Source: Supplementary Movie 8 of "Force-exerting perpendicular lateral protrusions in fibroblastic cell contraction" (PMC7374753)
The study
The authors culture fibroblastic cells on suspended, aligned polystyrene nanofibres coated with fibronectin, a simplified model of aligned extracellular matrix. They film how cells behave at their sides, away from the two ends, and use fibre deflection elsewhere in the study to measure force.

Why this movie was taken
It is part of the basic description of the sides of elongated cells on parallel fibres, seen at high magnification. It is a single panel of live, label-free transmitted-light (phase) imaging in grey, with no fluorescent marker. The cell type is not stated for this movie; the culture methods describe human bone marrow-derived mesenchymal stem cells, so these are likely. No drug treatment is mentioned. Fibres are about 250 nm in diameter, nominally 8–10 µm apart. High-magnification movies (40x or 63x) were taken at 1 s intervals. The printed clock runs from 0 to 02:40.001, read here as minutes:seconds. Scale bar 10 µm. "Twine" is the authors' word for a thin, filament-like lateral extension of the cell.

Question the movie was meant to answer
What does the membrane at the side of the cell do over time, and how do its shape and texture change, if at all?

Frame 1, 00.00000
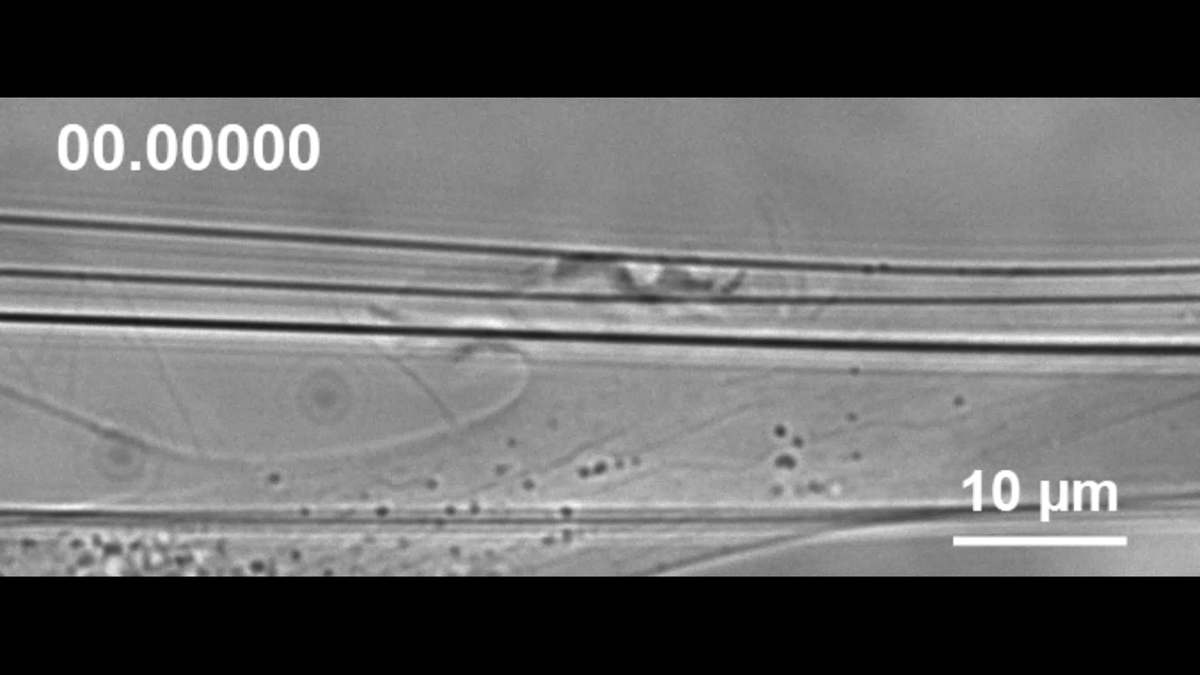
A fibroblastic cell, probably a mesenchymal stem cell, is spread as a thin sheet between suspended fibronectin-coated fibres, and its side is under tension. Such cells generally hold the fibres through integrin adhesions while actomyosin pulls inward. Membrane spanning the open gap has nothing beneath it to grip, so it typically bows inward into a concave arc between anchorage points. In fibroblasts, actin polymerisation can still push ruffles or thin filaments out from such an edge. The movie asks whether this side is a passive, taut border or an active one that sends out twines.

At the start, the cell's free edge sweeps in a smooth curve from the lower fibre region up toward the thick fibre, ending in a rounded, folded lip beside it. That lip may be a small ruffle or lamellipodium. Fine, straight strands cross the cell-free gap between the arc and the fibre; they could be twines or retraction fibres left as the edge withdrew, and one frame cannot decide. Irregular folded membrane also lies between the upper two fibres. Inside the sheet, dark granules, probably vesicles or lipid droplets, are scattered along faint oblique lines that may be actin bundles or membrane folds, consistent with a stretched, tensed cytoplasm.

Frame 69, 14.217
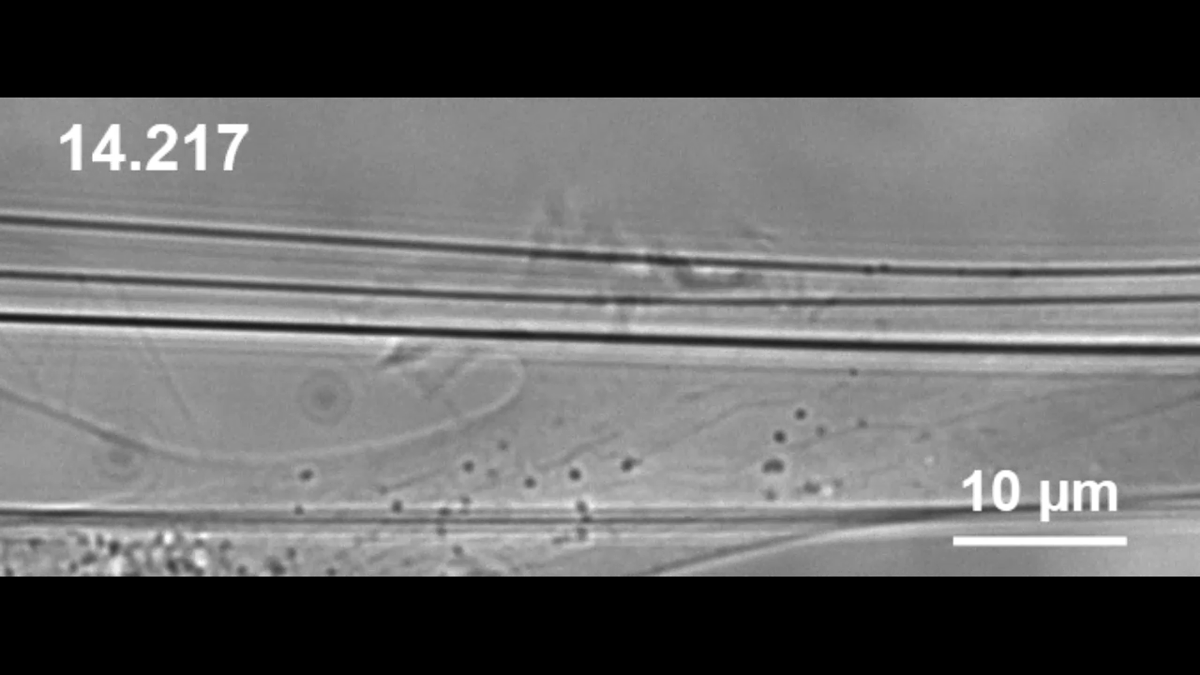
The cell's side is doing two things at once: the taut arc holds its shape, while neighbouring membrane ruffles within seconds. The unchanged arc suggests that tension and anchorage are balanced. In the gap beside its rounded end, just below the thick fibre, a thin projection appears by about 5 s, becomes a kinked, angular fold by 7 s and then a compact dark wedge. This looks like a small ruffle, probably driven by actin assembly, though a loosened strand folding back could look similar. The oblique strand next to it loses its original straight course, whereas the strand farther along the gap stays taut.

On the upper fibres, the folded membrane rearranges: from about 9 s, thin spikes and veils rise past the outermost fibre as the dark folds between the fibres thin out. The ruffling is therefore local, and no new twine clearly spans the gap. Granules in the sheet shift by up to a few micrometres, some probably carried by microtubule motors, under a steady edge.

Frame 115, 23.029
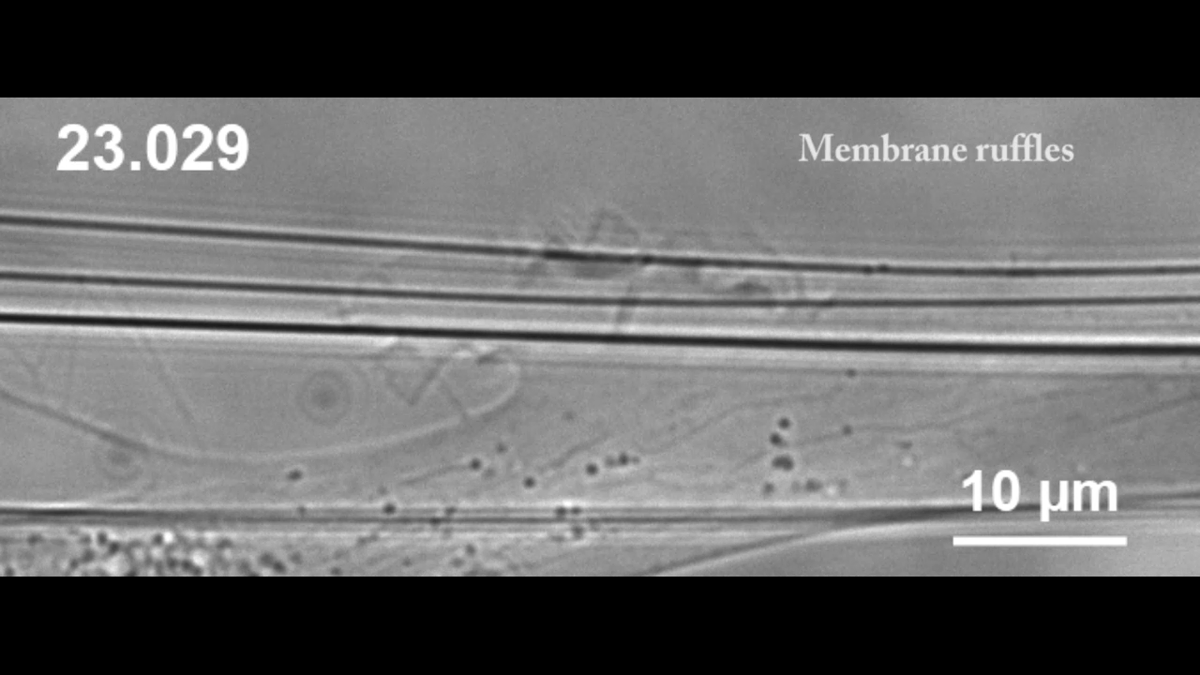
The cell's side keeps remodelling its ruffles while the main arc beneath them stays put. Beside the rounded lip, the dark wedge shrinks from about 17 s and is nearly gone by 20 s. An oblique strand then stands out in its place, and by 23 s thin membrane there has opened into a new angular fold. This rise, collapse and refolding within seconds fits short-lived actin-driven ruffling better than a single loosened strand falling back, and the authors' caption now names membrane ruffles.

On the upper fibres, the upright spikes give way to a broader, folded veil with a dense patch on the outermost fibre, while the dark fold below it thins and shifts along the fibres. A short strand between the middle and thick fibres becomes more distinct, perhaps a membrane fold seen edge-on or a filament under tension. Ruffles probably form where membrane is locally slack, whereas the arc remains taut. Several granules regroup within the sheet, so its interior stays mobile.

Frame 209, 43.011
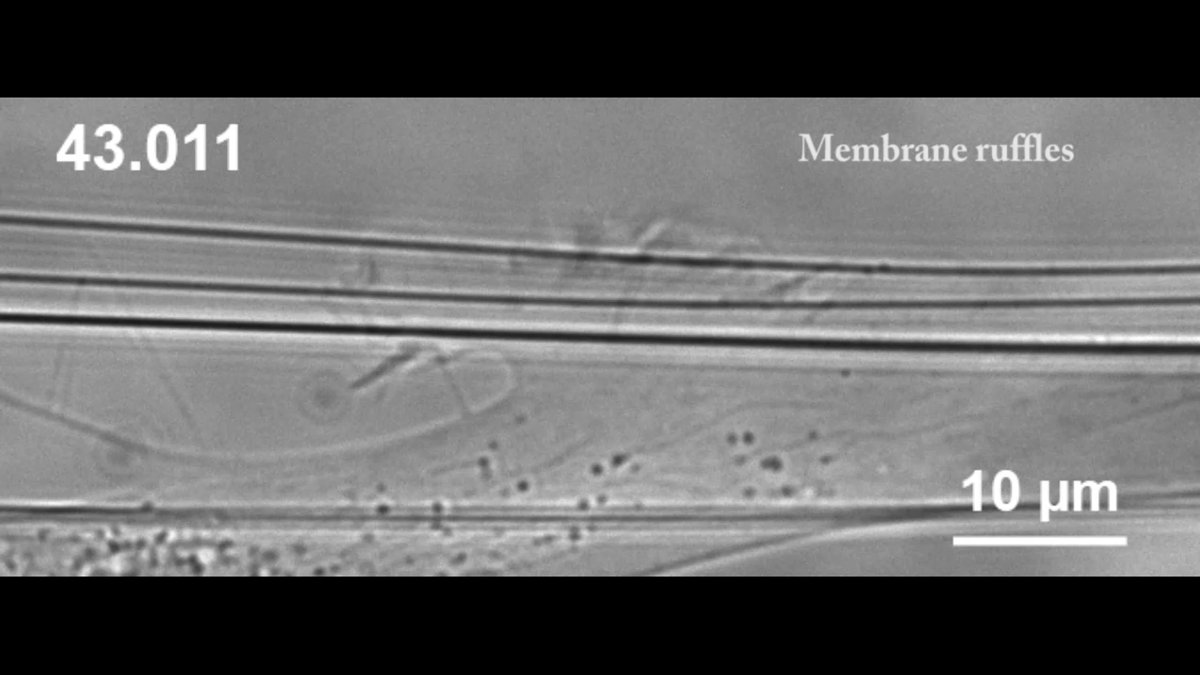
The ruffle beside the lip has collapsed into a narrow, rod-like projection, the closest thing so far to an emerging twine. The angular fold gathers into a dark wedge by 30 s and a slender spike by 33 s. Its free tip then creeps roughly 2 µm farther into the open gap by 43 s, a speed compatible with actin polymerisation. The ruffle may be supplying membrane while bundled actin stiffens the spike, although a fold turning edge-on could look alike; it has not bridged the gap.

Farther along the gap, a Y-shaped strand straightens abruptly between 35 and 36 s and comes to lie beside a neighbour that was already there. One upper arm probably let go, so the remaining filament snapped straight between its anchors, the best sign yet that these strands carry tension. Beside the lip, another short strand now crosses the rounded end of the gap, and the arc bends slightly at its foot, as if pulled there. The main arc barely moves, but the rounded lip has advanced about 0.9 µm into the gap since the start. On the outermost fibre, a dense patch and tall spike peak near 30 s, then relax into a lower, folded veil.

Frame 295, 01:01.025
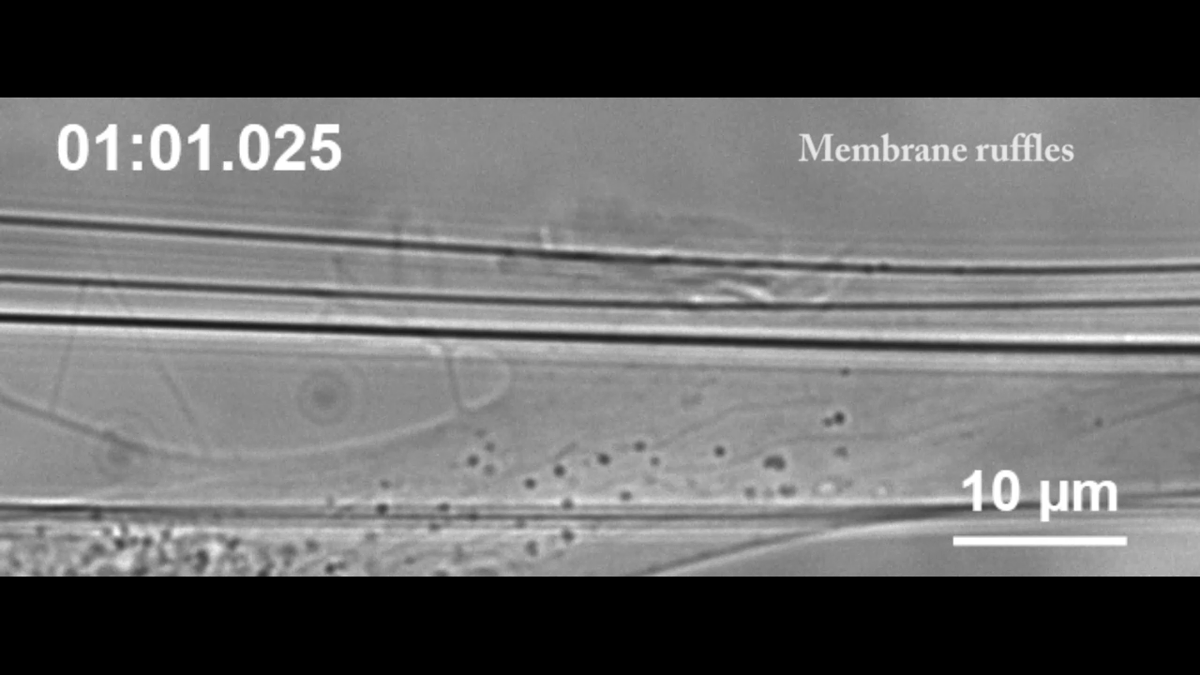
The cell withdraws or dismantles the rod-like projection beside the lip, so it was a transient ruffle product rather than a maturing twine. It is still dark at 46 s, thins and shortens from 49 s, and is gone by about 58 s without bridging the gap. Probably its actin disassembled and its membrane rejoined the edge, though tilting out of focus could contribute. By contrast, the short strand across the lip persists and the arc turns a clearer corner at its foot, as expected of an anchored, tensed filament. The two neighbouring strands farther along merge into one by about 57 s, probably by zipping together.

On the upper fibres, the ruffle shifts inward: the fold on the outermost fibre gives way to curved folds between the fibres by 49 s, which reach the middle fibre by 61 s. Rearward actin flow could carry it; ruffles are also known to coil around suspended fibres (PMC10497540). Meanwhile, a faint veil spreads beyond the outermost fibre and new folds appear farther along.

A granule pair travels roughly 4 µm along the sheet in about 11 s, then pauses, a pace typical of microtubule motors.

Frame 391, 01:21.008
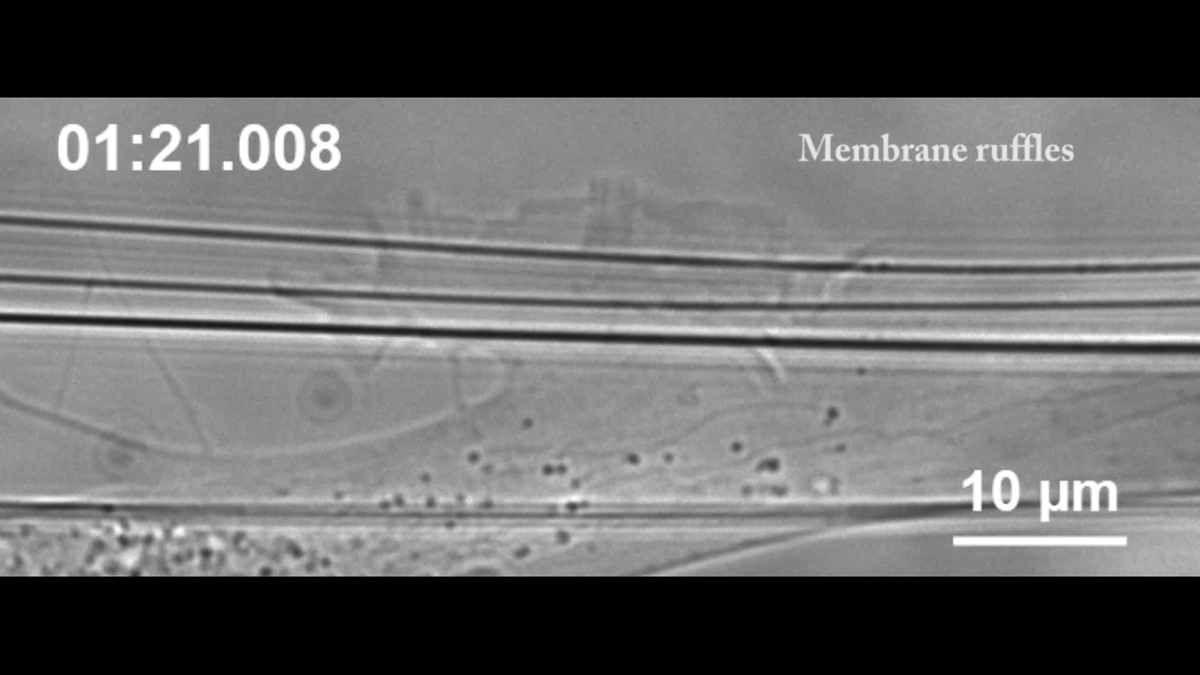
The cell's ruffling splits in two directions: folds travel inward over the fibres while thin membrane spreads outward. The folds cross the middle fibre by about 66 s and reach the thick fibre by 71 s; by 81 s a crease lies just inside it, over the sheet. This sustained inward movement, roughly 4 µm in 20 s, strengthens the suggestion that rearward actin flow carries ruffles over the cell surface, more than a ruffle coiling around one fibre would. Meanwhile the veil beyond the outermost fibre broadens into a scalloped sheet with upright ribs, probably creases or actin bundles.

Nearer the lip, an upright fold sharpens by 67 s, then bends and fades. Below it, a wedge of membrane opens between the middle and thick fibres; its tip creeps about 1 µm along the middle fibre in 10 s, probably by actin polymerisation. A brief projection at 64 s and an angular fold at 81 s show the gap beside the lip ruffling repeatedly. Neither becomes a spanning twine, and the anchored strands persist. The rounded lip creeps a further 0.4 µm or so into the gap.

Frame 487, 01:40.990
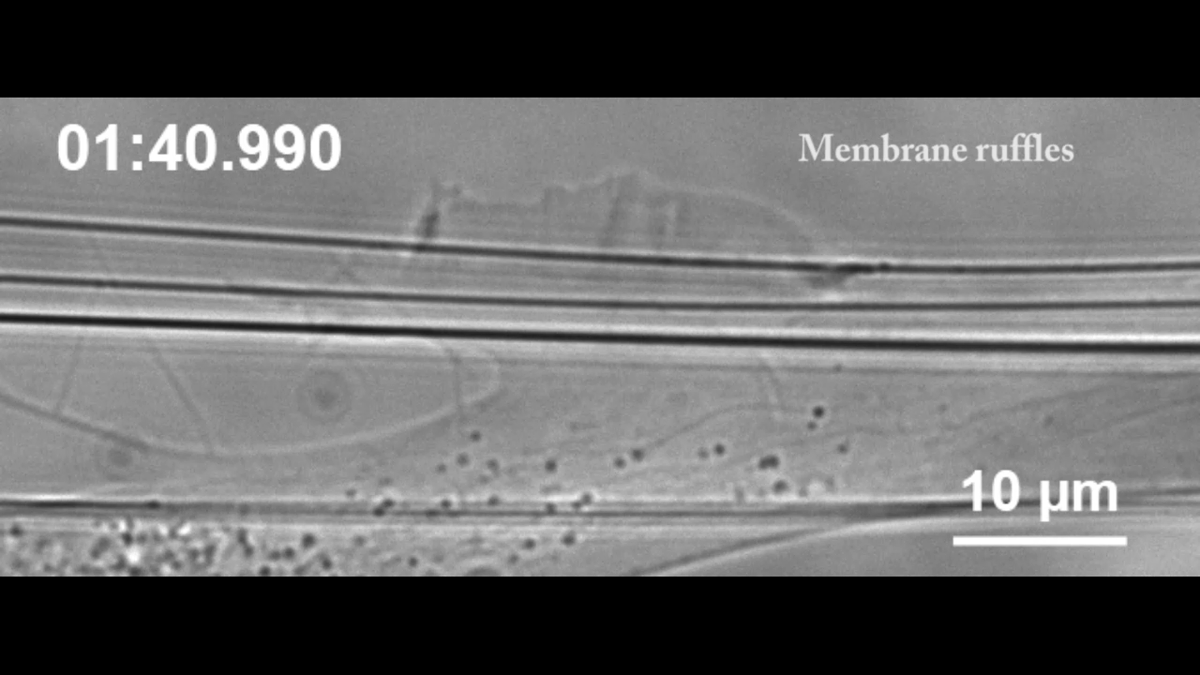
The cell consolidates its outer veil and clears the smaller ruffles nearer the lip, so the most active ruffling now sits on the outermost fibre. The veil still reaches about 5 µm beyond that fibre, but its scalloped rim becomes a smoother arch on the side away from the lip. Its lip-side end gathers from about 88 s into a dark, upright pleat that shifts roughly 2–3 µm along the fibre, probably as that margin is drawn in. At the opposite end, a fold flares abruptly by 98 s and compacts into a dense wedge by 101 s; local actin assembly followed by folding back is likely, though membrane buckling could contribute.

In the gap beside the lip, a stubby projection at 84 s is gone by about 91 s. The wedge on the middle fibre pokes past it around 88 s, then fades by 98 s, so its earlier advance was transient. The crease over the sheet lingers in place and thins, with no further inward travel evident. The anchored strands persist, but the border is not fixed: the sheet has advanced slowly at the lip, narrowing the pocket behind the short strand from about 3.4 µm at 43 s to 2.2 µm.

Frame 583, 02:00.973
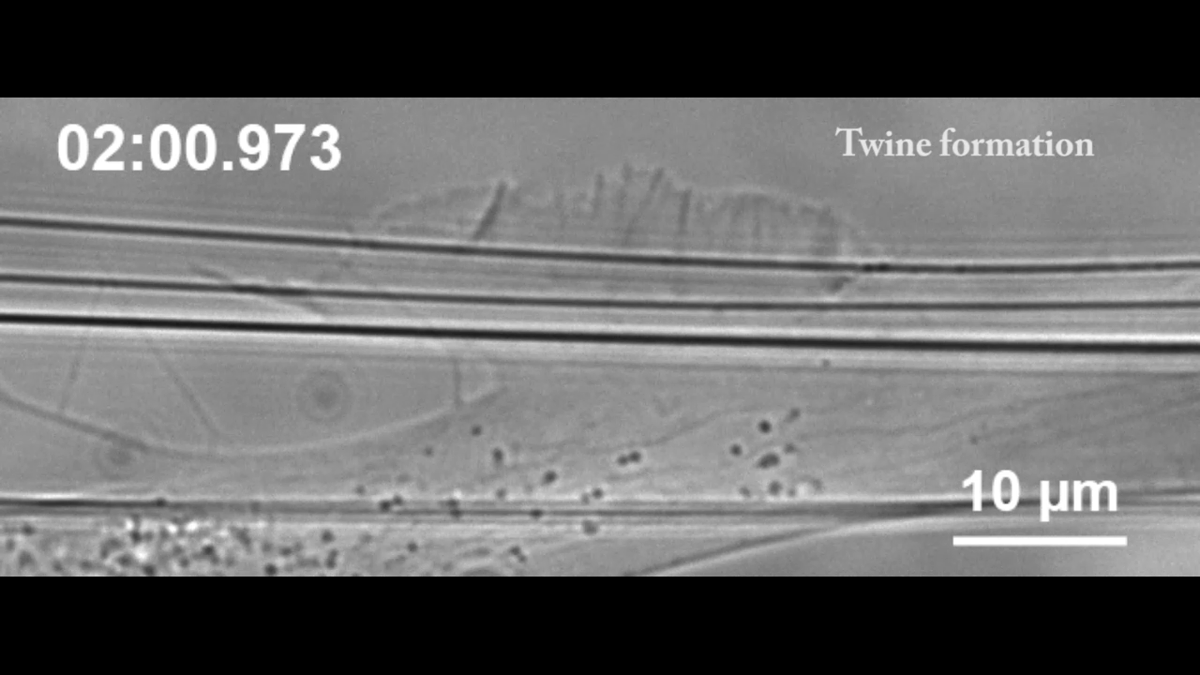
The cell turns its outer veil from a nearly plain sheet into a ribbed one, the clearest step toward twines so far. From roughly ten ribs at 101 s, about fifteen stand along the veil by 112 s, and they sharpen as the rim between them turns serrated. The authors' caption changes to twine formation at about 110 s, just as this happens, and they describe twines as denser structures into which ruffles stratify. The ribs are probably actin bundles condensing within the sheet, as columnar spikes support the veils of linear ruffles elsewhere (PMC11507850), although creases could look similar.

Thin membrane also spreads beyond the dark pleat toward the lip side from 108 s, while the pleat tilts and drifts about 3 µm the other way. It is therefore a fold within the veil, not its retracting margin. The far wedge unfolds into the sheet.

Over the middle fibre, two short oblique folds darken by 111–114 s and together form a line about 8 µm long by 121 s. They meet the fibre at different points, which suits kinked membrane better than one straight filament. The crease over the sheet fades, and the rounded lip flattens as its pocket keeps narrowing.

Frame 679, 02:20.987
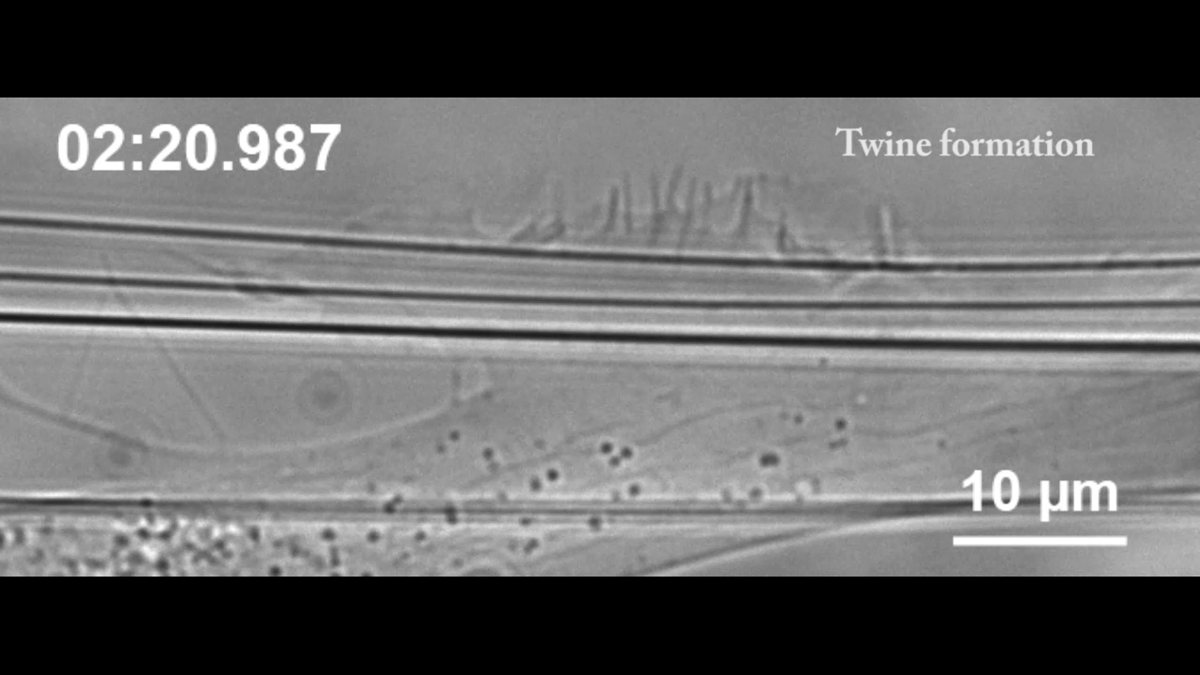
The cell pulls in both ends of its outer veil while the ribs stay standing, so they are beginning to look like separate filaments. The pleat lengthens and tilts away from the lip until about 131 s. Between 134 and 141 s most of the membrane on its lip side vanishes, moving the veil's main margin roughly 6–7 µm along the fibre, and the pleat slumps into a low fold. Upright ribs up to about 5 µm tall remain, now separated by deep notches. This supports bundled actin outlasting the thinner sheet between, and it fits the authors' account of ruffles resolving into twines, although creasing could look similar. At the opposite end the margin folds down as a new pair of upright spikes rises on the outermost fibre from about 134 s.

The oblique line over the middle fibre does not last in that form. Its limb toward the thick fibre fades by about 138 s, and the other is joined by a second fold, becoming a blurred, branched crease by 141 s, so it was probably folded membrane. The gap strands hold, as tensed, anchored structures would, while the lip pocket narrows further and granules keep regrouping.

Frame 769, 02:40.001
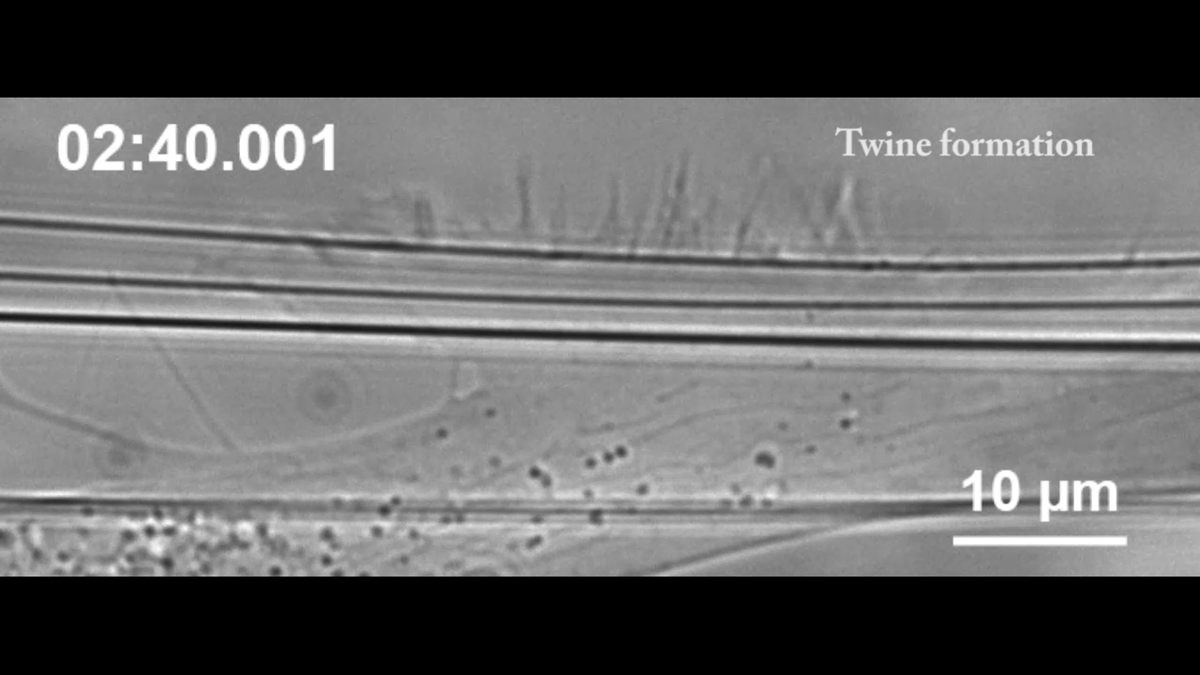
The cell briefly re-extends its outer veil toward the lip side, then the veil crumples while its ribs stand out as separate spikes, the best candidates here for twines. By 144 s thin membrane has reoccupied about 9 µm of the outermost fibre as a low arch, whose rim becomes ragged and folded from about 150 s. Farther along, slender spikes about 4–6 µm tall persist as the sheet between them thins, further supporting actin bundles outlasting membrane veils. The far pair tilts and crosses by 153 s, so the spikes can pivot on their bases. Dark folds at its base move into the next gap between 147 and 150 s, then vanish, consistent with rearward flow. No spike is seen reaching another fibre.

The crease over the middle fibre contracts into a short, dark fold at 147 s and is essentially gone by 153 s. The anchored gap strands hold to the end. The border is stable but not still: the lip has advanced nearly 3 µm in all, leaving a pocket only about 1 µm wide behind the short strand, perhaps because actomyosin draws the concave edge forward. This side therefore combines a slowly advancing, probably tensed border with ruffles that continually rebuild and leave spikes.

